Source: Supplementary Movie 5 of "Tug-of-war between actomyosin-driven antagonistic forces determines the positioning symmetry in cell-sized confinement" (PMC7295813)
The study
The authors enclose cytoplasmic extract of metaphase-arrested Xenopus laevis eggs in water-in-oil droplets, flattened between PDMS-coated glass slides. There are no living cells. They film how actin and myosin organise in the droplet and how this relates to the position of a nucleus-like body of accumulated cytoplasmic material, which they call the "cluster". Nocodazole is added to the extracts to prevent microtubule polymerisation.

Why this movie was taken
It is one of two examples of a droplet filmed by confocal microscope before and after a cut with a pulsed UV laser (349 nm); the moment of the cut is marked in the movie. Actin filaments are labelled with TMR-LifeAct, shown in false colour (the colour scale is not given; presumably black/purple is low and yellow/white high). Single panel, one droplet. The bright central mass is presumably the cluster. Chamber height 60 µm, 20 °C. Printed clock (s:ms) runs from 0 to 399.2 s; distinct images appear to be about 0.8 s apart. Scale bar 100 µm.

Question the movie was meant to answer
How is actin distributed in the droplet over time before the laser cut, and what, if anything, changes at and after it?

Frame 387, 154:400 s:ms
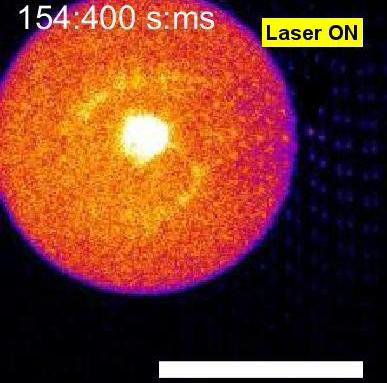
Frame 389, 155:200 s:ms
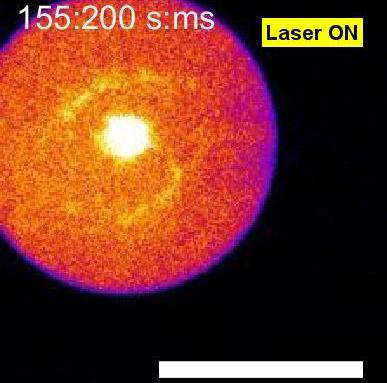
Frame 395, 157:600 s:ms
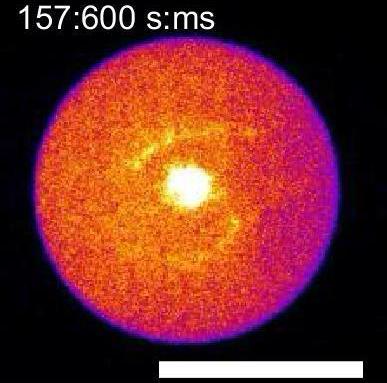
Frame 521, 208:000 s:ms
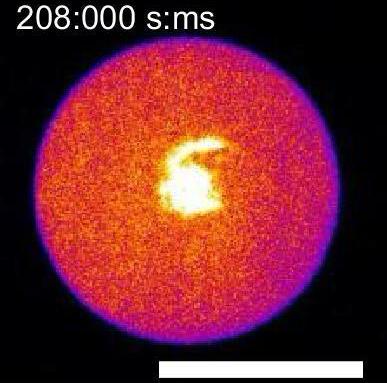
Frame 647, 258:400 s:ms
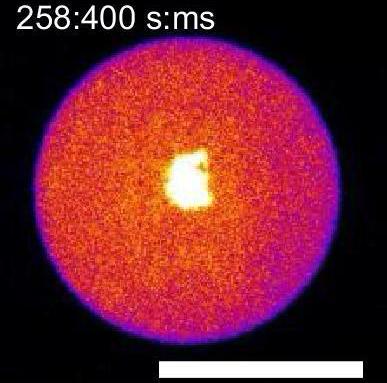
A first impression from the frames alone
A free-ended actin arm retracts along its own length more than it moves inward. Seen: the tip withdraws along the arm by about 10 µm between 169 and 207 s and about 10 µm more by 258 s. Over the first of these periods the arm comes only about 4 µm closer to the droplet's centre, and the notch then fills from the base outward. Inference: contractile stress runs along the band, and curved tension becomes inward pull only when the band is continuous. This looks like a natural test of hoop tension. Disassembly from the tip could give the same retreat.

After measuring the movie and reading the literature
Cut actin ring shortens along its own arc
In one droplet, the longer arm of a laser-cut actin ring shortened by drawing its material together along its length rather than only losing it from the tip, although other open pieces of ring in the same and a second droplet still moved inward.

First, what is missing. The shortening was measured with marks in one arm of one droplet. An automatic version of the test on the other arm, a later arc and the intact ring was too noisy to confirm or contrast it. No drug, sham cut or z-stack exists, so cause is untested.

A ring of actin and myosin was contracting in a droplet of frog egg extract when a laser opened it. The first reader noticed that the longer free arm then drew back along its length more than it closed inward. The pixels agree for the first period: the tip withdrew about 8 µm between 170 and 208 s (then about 10 µm more by 256 s), while the top of the arm came about 5 µm nearer the droplet centre. Because the arm is splayed, the tip's motion is also mostly toward the centre (7.3 of 8.5 µm); the contrast is along versus across the arm.

The reader asked for marks along the arm. Five natural ones can be followed from 163 to 184 s, and 4 of 4 spacings between neighbours shrink, to 0.62-0.74 in the first 16 s. The kymograph shows the same without tracking, and the signal rises. Loss of actin from the tip alone would not do this. The marks converge on a point under the arm's own arch, about 18 µm from the cluster, though the matching control on the intact ring fitted poorly. After about 184 s saturation ends the test, and contraction of gel just around the arm cannot be separated from tension in the band.

The reader's wider inference, that inward pull needs a continuous band, goes against the data. The arm's far end moved about 8 µm inward in 16 s. Four of four other open pieces also moved inward: the lower arm, a later, almost straight arc with two free ends, and two arcs in Supplementary Movie 4, which closed at nearly intact speed. The cut arch was slower than the intact ring's top, but that is one ring each.

The paper already reports the main point: the legend of Supplementary Fig. 5 says some opened rings 'did not contract toward the center, but contracted along the arcs', and panel b shows this arm. Supplementary Fig. 4 shows density rising on an intact ring. Related loose-ended or severed bands are known in zebrafish and yeast. What remains is a strain measurement in one arm. Absolute speeds are uncertain because the movie clock and figure labels disagree.

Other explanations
1. Tip disassembly alone: the outline would look the same; against it, all four spacings shrink and the signal doubles. About 5% up to 184 s; after that marks merge and the arm saturates, so it is untested.
2. Local contraction of the surrounding gel, with the arm as passive marker: not separable here, as the background carries no trackable texture. Uniform contraction toward the cluster or droplet centre is less likely, given the off-cluster convergence point and spacing ratios (0.62-0.74) below the mean distance ratio (0.84). But five marks on one upper arc constrain the centre weakly, and the intact-ring control fitted poorly (residual 4-5 px). About 20% together.
3. Tilt or defocus: single plane; against, the tip brightens and sharpens; 0.7 foreshortening needs about 45°. About 3%. Not excluded by a z-stack.
4. Passive elastic recoil: probably contributes early; later shortening with rising signal is less like it. Untested.
5. Laser damage to right-hand anchors: may explain the splay; no sham cut exists.

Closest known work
Nearest: PMC7295813 (source, opened): states contraction along the arcs for these movies. What is left is only the strain measurement in one arm and the count of open pieces that still move inward.
PMC12916326 (opened, passages): zebrafish open-ended contractile band; cut or unanchored bands retract, cytoplasmic anchoring lets a loose-ended band ingress. Same question of a loose-ended band; differs in living embryo, microtubule anchoring.
PMC10047812 (opened, passages): severed fission yeast ring tips recoil 0.45 µm (24 s) then mostly heal; this arm did not reclose and kept shortening.
PMC7173961 (opened, passages): contracting Xenopus extract droplets; no ring cutting found in the passages.
PMC5490010, PMC5673306: not opened, abstracts only; laser cuts report tension.

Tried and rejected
Inferno colour inversion failed; a Fire table recalled from memory was used through luminance, so intensities are roughly ordinal. Circle fits to the intact ring were biased by the cluster. Automatic tip at frames 617 and 641 in a check caught the clock text; discarded. Third-arc lengths before frame 773 caught the cluster. Movie 4 angle counts include cluster texture; unused.
Missing tests run after the first submission, with automatic beads: intact ring upper half, 10 of 19 and 9 of 14 spacings shrink (medians 0.98, 0.87); lower half 12 of 12 and 10 of 18; lower arm 8 of 12 and 7 of 11; third arc 8 of 14; upper arm 8 of 10 and 8 of 9. Picks include off-ring specks and merges (ratios of 0), so this is neither a clean replicate nor a clean control. It did not confirm shortening in the lower arm or third arc, and it did not show that the cut arm differs from the intact ring in strain.
Cannot be run: photoactivated marks, myosin inhibition after the cut, sham cut, z-stack.

